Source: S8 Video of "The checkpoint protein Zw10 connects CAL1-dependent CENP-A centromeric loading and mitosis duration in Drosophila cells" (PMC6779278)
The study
The authors use cultured Drosophila S2 cells to ask how the loading of CENP-A, the histone H3 variant that marks centromeres, relates to progress through mitosis. They change the levels of CENP-A, its chaperone CAL1 and spindle checkpoint proteins, and film living cells.

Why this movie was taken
It is the CENP-A RNAi condition of a knockdown experiment, designed to lower CENP-A only partially; a separate movie (S7 Video) shows the control dsRNA. Cells stably express GFP-CENP-A (centromeres) and mCherry-Tubulin (microtubules, including the mitotic spindle) and were treated with CENP-A dsRNA for 72 h before filming. The caption does not state the display colours; from the frames, GFP-CENP-A appears green and mCherry-Tubulin grey. Single panel. Imaged on a DeltaVision widefield microscope, 40X, at 25°C, z stacks with 1 µm steps, one time point every 3 min. The full recording lasted 16 h; this clip has 25 frames, with a printed clock from 0 to 72 min. Scale bar 5 µm.

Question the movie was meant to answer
How does a cell treated with CENP-A dsRNA go through mitosis, and how long does it take from nuclear envelope breakdown to anaphase entry?

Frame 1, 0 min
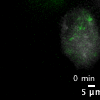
This Drosophila S2 cell carries GFP-CENP-A, which marks centromeric chromatin, and mCherry-Tubulin, which reports microtubules. CENP-A nucleosomes specify where each chromosome builds its kinetochore. In mitosis, kinetochores capture spindle microtubules, and unattached ones produce the checkpoint signal that holds off anaphase. In flies, CAL1 deposits new CENP-A; earlier work on S2 cells placed this loading mainly in metaphase (PMC3093364), or more broadly from mitosis to G1 (PMC5987708). After 72 h of CENP-A dsRNA, the cell should have less CENP-A but probably still some at its centromeres. The experiment asks whether that shortage changes the time from nuclear envelope breakdown to anaphase.

The cell has not yet built a spindle: its tubulin is spread through the cytoplasm, with no pair of asters and no bipolar array. A few uneven GFP-CENP-A foci stand out, scattered through one half of the cell. Their small number says little about depletion, because the roughly 13 centromeres of an S2 cell cluster into 3–6 foci throughout interphase (PMC3093364); and some of these foci, including the brightest one at the cell's edge, may not be centromeres. A slightly tubulin-poor area beside the foci may be part of the nucleus, but its boundary is too indistinct to time envelope breakdown. The elongated shape and lack of asters suggest interphase, probably G2.

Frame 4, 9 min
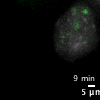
The cell still has not assembled a spindle. Over these 9 min its tubulin stays spread through the cytoplasm as small clusters and occasional short bundles that do not hold their place between time points, with no pair of asters and no bipolar array. A diffuse tubulin-rich area persists away from the brightest GFP patch, and could be a microtubule-organising region or simply thicker cytoplasm. The cell changes shape, narrowing at one end and then broadening, probably through cortical activity rather than mitotic rounding.

The GFP-CENP-A spots shift and vary in brightness without aligning or separating into sets, so nothing here indicates congression or segregation. The brightest patch stays at the cell's edge and is also brighter than its surroundings in the tubulin channel, so it is more likely an autofluorescent vesicle or aggregate than a centromere. The weaker inner spots are better candidates for clustered interphase centromeres. No steady tubulin-free nuclear area can be followed, so envelope breakdown cannot yet be timed, and the cell is probably still in interphase.

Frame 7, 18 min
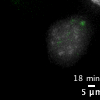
The cell is probably entering mitosis: it pulls in and rounds up, its projected area falling by about a fifth between 12 and 18 min, although it still has no bipolar spindle. Its microtubules remain in short clusters that change from one time point to the next. Two brighter clusters now lie near the edge farthest from the brightest GFP patch, but they are weak beside the two bright asters that flank the nucleus before breakdown in the control-dsRNA cell (S7 Video), so I would not call them asters.

At 12–15 min tubulin was sparse on one side of the cell, next to a row of GFP-CENP-A foci, and by 18 min it is more even there. Tubulin entering the nuclear space at envelope breakdown could do this, and the control nucleus fills in this way. But this area was not distinct at 3–9 min either, so the cell rolling, thickening or shifting in focus as it rounds is an alternative, and I would not start the mitotic clock here.

The foci roughly keep their order as the cell moves, suggesting that several are persistent structures rather than noise. They do not congress or separate. The inner foci become dimmer by 18 min while the patch at the edge stays bright. Defocus, bleaching or the break-up of interphase clusters into single centromeres, which occurs in early mitosis of S2 cells (PMC3093364), would explain this better than CENP-A loss within minutes.

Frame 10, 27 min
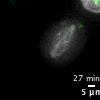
The cell has entered mitosis and built a bipolar spindle within about 9 min. Between 18 and 21 min tubulin gathers into a dense central mass around GFP-CENP-A foci while the surrounding cytoplasm dims. This fits nuclear envelope breakdown, when tubulin and assembly factors reach the chromatin, so I would start the mitotic clock at about 21 min, give or take one time point. The mass then lengthens, and two tubulin-rich points at one end at 24 min give way to a single pole by 27 min. Motors probably focused these microtubule ends; S2 cells often cluster extra centrosomes this way. A small tubulin focus on the spindle's flank may be another organising centre.

Several weak foci now lie inside the spindle, supporting their identity as centromeres, but they are strung along its axis rather than aligned at an equator. This looks like prometaphase, with the checkpoint presumably active. The brightest patch stays outside the spindle, so it is probably not centromeric. A neighbouring cell has far brighter GFP-CENP-A, so levels vary between cells.

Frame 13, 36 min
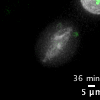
The cell stays in prometaphase, about 15 min after probable envelope breakdown, and is still remodelling its spindle. The spindle lengthens and one pole sharpens between 27 and 30 min, but its length then holds nearly steady. That early stretch is more likely spindle maturation than anaphase elongation, because no GFP-CENP-A foci separate toward the poles.

The tubulin focus on the spindle's flank persists, and by 36 min a thick microtubule bundle joins it to the nearer pole. This strengthens the idea of an extra organising centre, perhaps being drawn into that pole by motors, though it has not merged. A second tubulin-dense spot near mid-spindle carries one of the few GFP-CENP-A foci at 36 min, so it could be a kinetochore fibre, or simply crossing bundles.

The few detectable foci in the spindle now lie mostly near its middle, hinting at congression, but they are too faint to establish a metaphase plate. Unattached kinetochores probably still sustain the checkpoint. The patch outside the spindle keeps its place beside one pole and takes no part in these movements, as expected of a vesicle or aggregate rather than centromeres.

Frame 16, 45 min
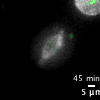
The cell is still held before anaphase, about 24 min after probable envelope breakdown, while it keeps reorganising its spindle. Pole-to-pole length stays nearly constant and no GFP-CENP-A sets separate, so unattached kinetochores could still be sustaining the checkpoint; without the control, I cannot call this a delay.

The thick bundle on one flank is gone by 39 min. A tubulin-dense spot near mid-spindle then shifts to the opposite flank and toward the nearer pole, broadening into a thick mass by 45 min. Motors may be drawing an extra organising centre poleward, but the spindle rolling about its long axis could also explain the change of side, so I cannot say that the original flank focus merged with the pole.

By 45 min tubulin is densest in the two half-spindles and thinner between them, where the few faint foci lie. This could be kinetochore fibres flanking congressing chromosomes, but too few centromeres are visible to confirm metaphase.

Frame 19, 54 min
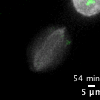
The cell has most likely entered anaphase between 51 and 54 min, when its spindle lengthens by roughly a quarter and the whole cell stretches along the same axis. Until 51 min the spindle keeps nearly the same length, dense half-spindles and faint foci near the middle. By 54 min the half-spindles have lost their density, as expected if kinetochore fibres depolymerise while sliding interpolar microtubules push the poles apart. One GFP-CENP-A focus now lies inside the spindle near one pole, with a barely detectable signal near the other, so segregated sister centromeres are plausible here but the tubulin change is the stronger evidence. A focus shift could dim tubulin but would not readily explain the elongation.

Checkpoint silencing and APC/C activation presumably preceded this. With breakdown between 18 and 21 min, anaphase took 30–36 min. The control-dsRNA cell (S7 Video) took 18–24 min by the same criteria, so this cell was slower, but a cell with uninduced CENP-A-GFP (S5 Video) took 27–33 min, and one cell per condition cannot establish a delay. At 48 min one end splayed into separate tubulin clumps that largely regathered by 51 min, so pole focusing remained dynamic.

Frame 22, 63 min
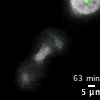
The cell has passed through late anaphase into telophase and is dividing, which confirms the anaphase onset I placed between 51 and 54 min. At 57 min the polar regions have lost most of their microtubules, leaving a broad midzone array. This array becomes shorter and denser through 60 and 63 min as the cell narrows around it to little more than half its 57 min width. Antiparallel microtubules are probably being bundled by PRC1/Feo and kinesins into a central spindle, while centralspindlin and Rho drive an actomyosin ring that squeezes it. The daughters remain joined, so abscission has not occurred.

GFP-CENP-A foci sit near opposite ends at 57 min, clearly at both for the first time, consistent with segregated centromeres. From 60 min a tubulin focus lies beside them in each future daughter and grows brighter by 63 min, probably a regrowing centrosomal array. One daughter looks richer in GFP, but it appears to have inherited the suspected vesicle, so this is not evidence of unequal segregation. The partial knockdown therefore permits mitotic exit here, although chromosome loss or lagging cannot be excluded.

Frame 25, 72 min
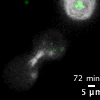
The cell has nearly completed cytokinesis: two rounded daughters remain joined by a narrow bridge packed with microtubules. Most of the furrowing happens by 66 min, when the broad midzone array collapses into a slim bundle, as expected if a contracting actomyosin ring compacts the central spindle. The bundle then keeps nearly the same width and density to 72 min. By 69–72 min it has a slightly dimmer centre between two denser halves, suggesting a maturing midbody, but it is unbroken, so abscission has not been seen.

Each daughter's tubulin focus, probably its centrosomal array, leaves the far end mainly between 63 and 66 min and now lies nearer the bridge. Nearby GFP-CENP-A foci shift the same way, so the daughters' contents are probably turning together as the cells round up. Centrosome movement toward the bridge is the alternative; in mammalian epithelial cells it was seen only occasionally (PMC2893098).

GFP-CENP-A foci remain few and faint, especially in one daughter, with no rise that would reveal new loading. A compact patch in the other is probably the suspected vesicle, but it can no longer be told securely from the spots beside it, so equal segregation cannot be judged. My 30–36 min estimate to anaphase stands.

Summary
CENP-A marks where each chromosome builds a kinetochore. Kinetochores capture spindle microtubules, and unattached ones delay anaphase through the checkpoint. This cell retained only a few faint GFP-CENP-A foci, some possibly non-centromeric, whereas the control-dsRNA cell (S7 Video) shows a dense group of foci in its spindle; yet it completed mitosis as far as late cytokinesis.

From 0 to 18 min it had no spindle, and from 12 min it rounded up. Between 18 and 21 min tubulin concentrated around the foci, the likely sign of nuclear envelope breakdown, and by 27 min the spindle was bipolar. From 30 to 51 min the spindle shortened only slightly while poles and bundles were remodelled. The few foci hinted at congression without proving a metaphase plate. By 54 min the spindle had lengthened by about a quarter and its half-spindles had thinned, indicating anaphase; by 57 min foci lay clearly near both ends. The midzone array compacted as a furrow ingressed from 57 to 66 min, and at 72 min the daughters were still joined by a microtubule-filled bridge. The remaining kinetochore function evidently allowed a bipolar division, but its accuracy cannot be judged.

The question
The movie answers this for one cell. The treated cell builds a bipolar spindle, enters anaphase and nearly finishes cytokinesis. Breakdown falls between 18 and 21 min and anaphase onset between 51 and 54 min, so the interval is 30–36 min, or 33 min counted from first frames. The frames at 18, 21, 51 and 54 min set the limits, and those from 57 to 72 min confirm mitotic exit.

Breakdown is inferred from tubulin alone; if the ambiguous filling of a tubulin-poor area between 15 and 18 min was breakdown, the interval would be 33–39 min. The control-dsRNA cell takes 18–24 min by the same criteria (breakdown 3–6 min, anaphase 24–27 min), so the treated cell is slower by roughly 12 min. That is the direction expected if scarce CENP-A slows attachment or checkpoint silencing. But a cell with uninduced CENP-A-GFP (S5 Video) takes 27–33 min, and published S2 spindles spend 30–40 min at steady length before anaphase B (PMC3080273). Whether depletion delays anaphase therefore needs many cells per condition.

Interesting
1. Spindle assembly looked unusual: no pair of bright asters preceded breakdown, as it did in the S7 and S5 cells; an extra tubulin focus lay on the flank (27–36 min); and one end splayed at 48 min. The printed bar makes the 36 min spindle about 30 µm long, but is probably wrong about two-fold: it also makes the S7 control spindle about 25 µm, and it disagrees with the 60X movie's bar. Rescaled from that movie, the lengths are about 14 and 11 µm, against a published mean of 8.6 µm (PMC3080273). This cell is still the larger, so polyploidy or abnormal centrosomes remain possible. Confidence is moderate for an extra organising centre and the bar error, low for polyploidy. Test with a centriole marker, DNA label and rechecked pixel size.

2. Each daughter's tubulin focus lies near the bridge at 72 min, both on the same side of it, having moved mainly between 63 and 66 min. Nearby GFP foci moved with them, which favours the daughters' contents turning as they round up over centrosomes migrating alone. Confidence in the position is fairly high, in turning moderate. Test with centriole, DNA and membrane markers in 3D through abscission.

3. The neighbour is brighter for both GFP-CENP-A and mCherry-Tubulin. Expression, ploidy or focus may therefore contribute alongside uneven knockdown, making GFP an imperfect measure of depletion. Confidence is moderate. Test by staining total CENP-A and DNA after filming, then comparing each cell's level with its mitotic timing.

